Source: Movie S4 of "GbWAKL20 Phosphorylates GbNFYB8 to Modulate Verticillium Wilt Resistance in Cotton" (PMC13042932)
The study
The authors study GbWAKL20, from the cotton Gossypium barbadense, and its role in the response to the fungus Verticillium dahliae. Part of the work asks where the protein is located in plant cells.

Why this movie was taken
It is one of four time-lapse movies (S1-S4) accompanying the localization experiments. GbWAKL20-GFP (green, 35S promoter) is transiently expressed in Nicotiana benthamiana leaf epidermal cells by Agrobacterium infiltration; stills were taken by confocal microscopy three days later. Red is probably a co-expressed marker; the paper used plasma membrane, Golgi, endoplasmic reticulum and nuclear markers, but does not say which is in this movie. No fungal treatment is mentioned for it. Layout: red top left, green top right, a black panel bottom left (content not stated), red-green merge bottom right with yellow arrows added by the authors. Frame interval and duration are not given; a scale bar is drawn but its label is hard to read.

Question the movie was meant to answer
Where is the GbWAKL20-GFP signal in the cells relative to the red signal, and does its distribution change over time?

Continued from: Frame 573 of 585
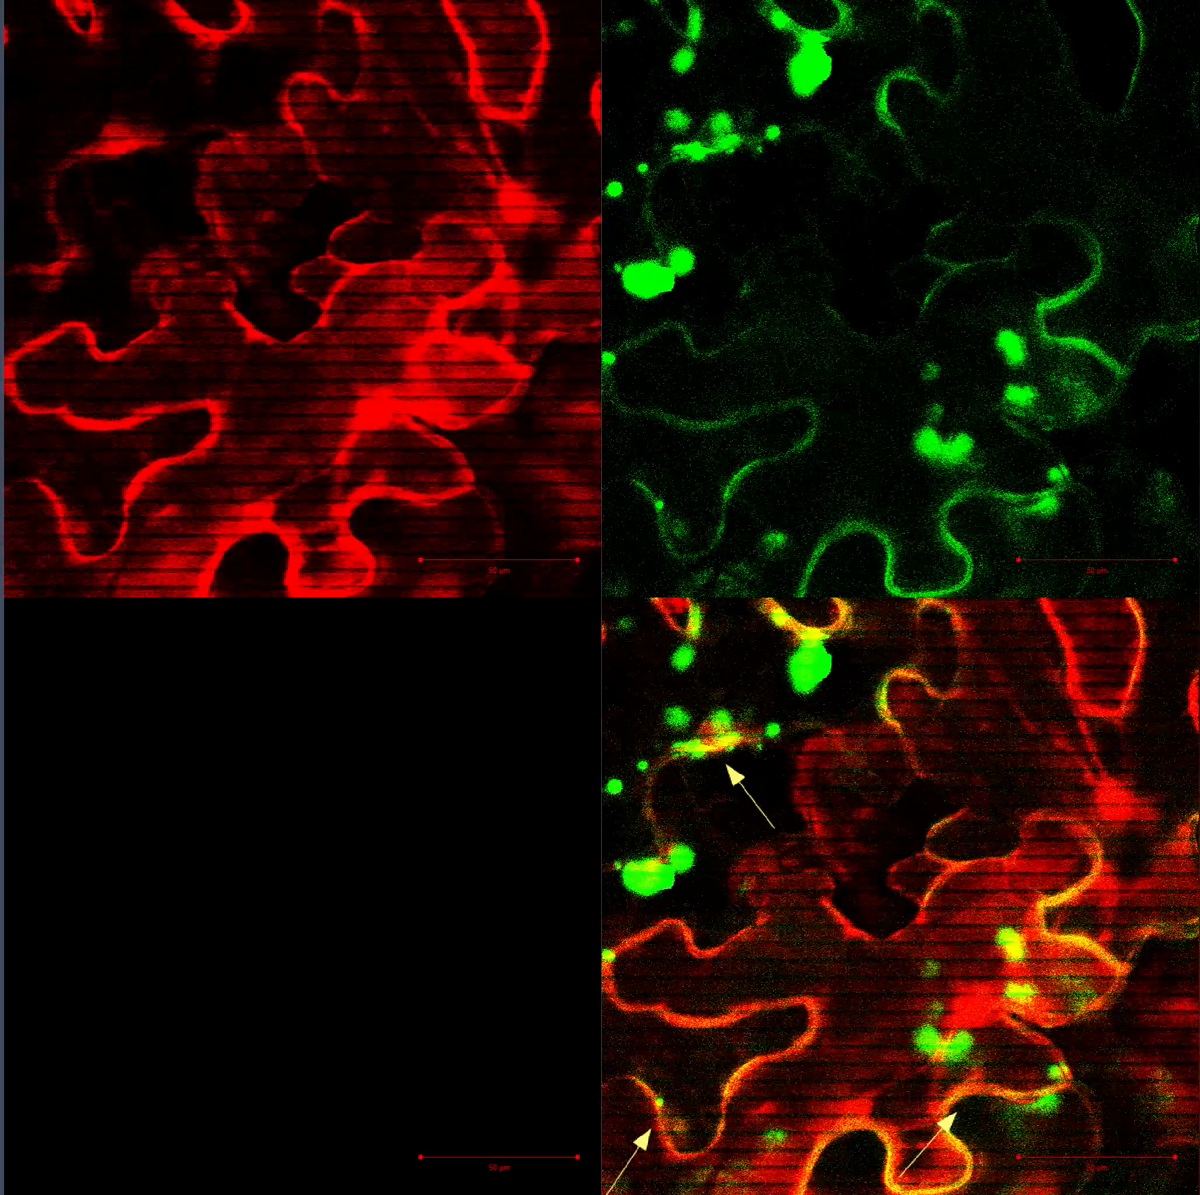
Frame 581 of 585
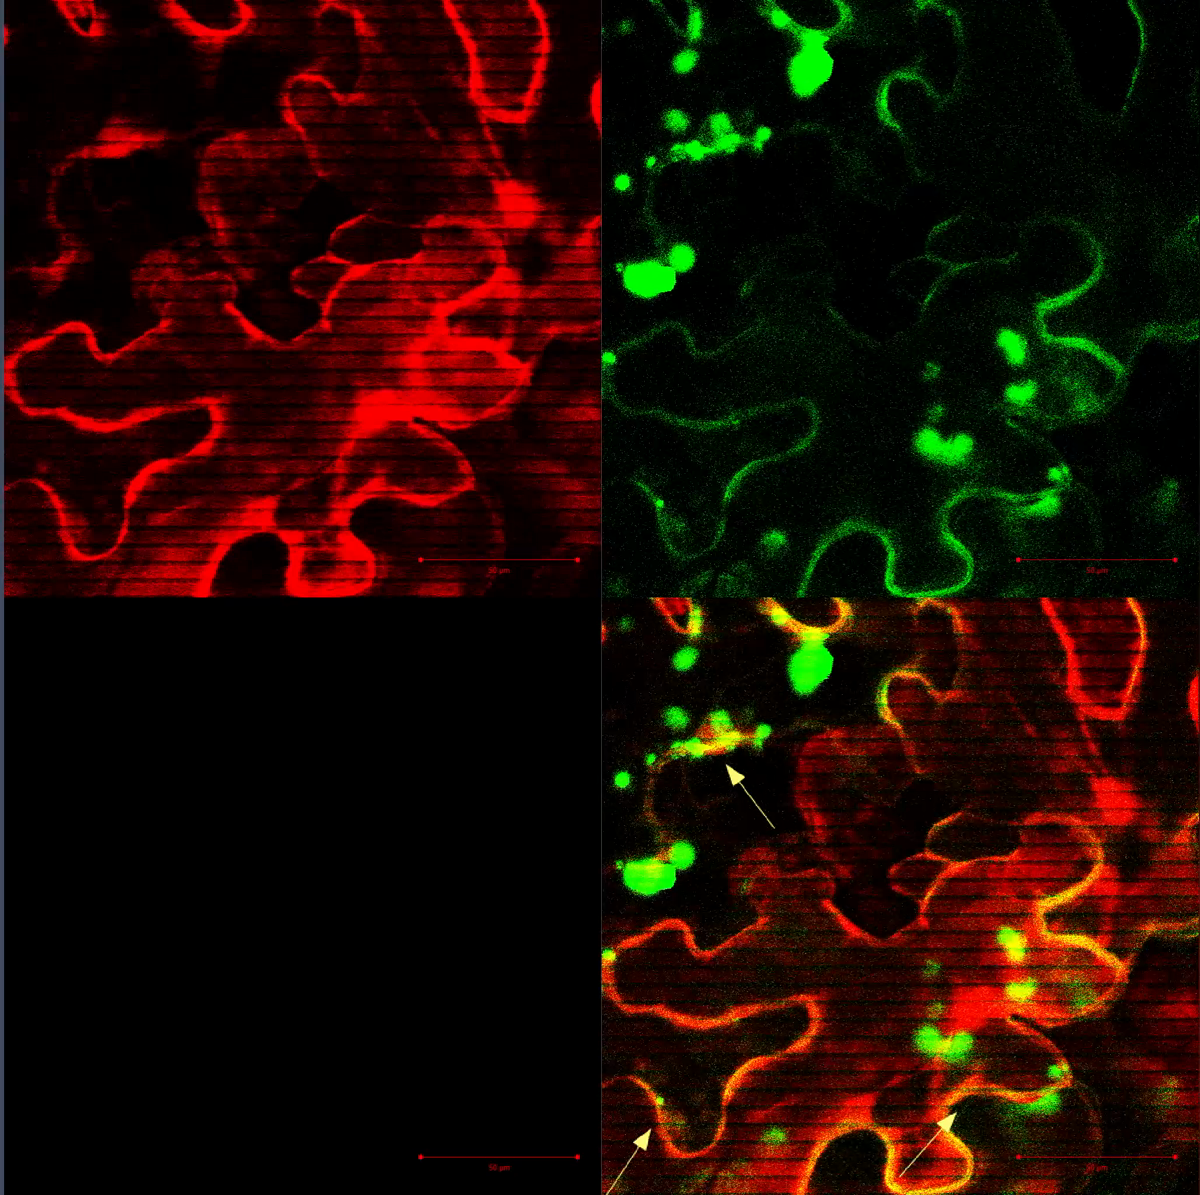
Streaming draws three small receptor bodies a little closer to the gathered cluster in the upper-left cell, continuing the convergence of the previous interval. Two GbWAKL20-GFP bodies on its lower left advance together by roughly 3 µm, if the bar is 50 µm, keeping their spacing, as cargo in one cytoplasmic stream would. The body at the opposite end moves about as far inward and now abuts the row. The large bodies barely move, so drift of the whole leaf cannot explain these opposing shifts. All three move in the same single step because the movie holds each scan for six or seven frames, so this interval holds only one new scan, and their speed and path within the step cannot be read.

ER-rich haze around the large cell's hub shifts slightly, without a matching GFP change. The small body lying along the upper outline stays in place, and the rest of the outline pool is unchanged, so bodies meet other bodies, but no delivery to the membrane is shown.

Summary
These leaf pavement cells hold GbWAKL20-GFP in two pools that behave differently: a faint, steady cell outline and bright bodies in the cytoplasm. The interval is unknown, so times are frame numbers; about 90 scans are each held for six or seven frames. Streaming rearranges marker-rich cytoplasm, probably including ER, and carries small and medium bodies through it, while the largest shift and change shape but travel little. In the wedge-shaped cell, a body leaves its corner, joins another (171-203), and the pair makes two runs separated by a long rest to reach the field edge (203-293). One body then returns and crosses the cell to the opposite edge (365-430). In the upper-left cell, bodies travel along a curved strand to a cluster in marker-rich cytoplasm (241-365). Others appear to leave (358-488), and more converge by 573-581. Merged-looking groups often separate again, so contact usually does not mean fusion. Streaming along actin is the likeliest carrier, but actin was not labelled. Focal changes explain some appearances and losses. Bodies do reach the outline: one leaves no trace after moving on (482-527), and two stay as local spots (436-581, 560-581). The outline around them does not brighten, so no transfer is demonstrated.

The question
The movie answers this partly. GbWAKL20-GFP overlaps the marker along many cell outlines throughout (1, 171, 307, 449, 581), as expected at the plasma membrane, but cortical cytoplasm or ER cannot be excluded. Most bright bodies carry only weak marker-channel signal, which GFP bleed-through could produce; some overlap or lie beside marker-rich cytoplasm, especially the upper-left cluster (307, 449, 581). The marker's hubs and strands mostly lack matching GFP. The bodies' distribution changes through movement and regrouping, whereas the outline signal changes by only a few per cent. The marker's identity is unknown, it saturates in places and dims by about a quarter by the end, and single-plane images do not show whether overlapping signals share a compartment. Exchange between pools, and any response to fungus, are untested.

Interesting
1. Bodies repeatedly gather in one marker-rich region (371, 449, 581). It could be a trafficking hub, perhaps near the nucleus, or just a slow zone in streaming. The gathering is clear; its function is uncertain. Latrunculin B, with actin and nuclear markers, would test both.

2. Bodies run from about 2 to 15 µm wide, and the largest is nearer 20 µm, if the bar is 50 µm. Bright bodies also occur in the paper's other three movies, whereas a related cotton kinase, GhWAK77-GFP, was reported only at the plasma membrane in tobacco epidermis (PMC8122570). They could be overexpression aggregates, clustered endosomes or vacuole-related compartments; aggregates are plausible, with low confidence. Movement does not decide it, since inclusion bodies of a viral protein move at organelle-like speeds in this species (PMC4591342). Native-promoter expression, untransformed controls, endosomal markers and electron microscopy would distinguish these.

3. The receptor-to-marker ratio varies along outlines: a curved upper lobe is receptor-rich, whereas the upper-right cell is marker-dominated (1, 581). This could reflect local enrichment, but unequal expression in neighbouring cells is likelier. The difference is clear, its cause is not. Sparse expression with a known membrane marker, plus plasmolysis, would test it; FRAP would show whether the steady outline still turns over.

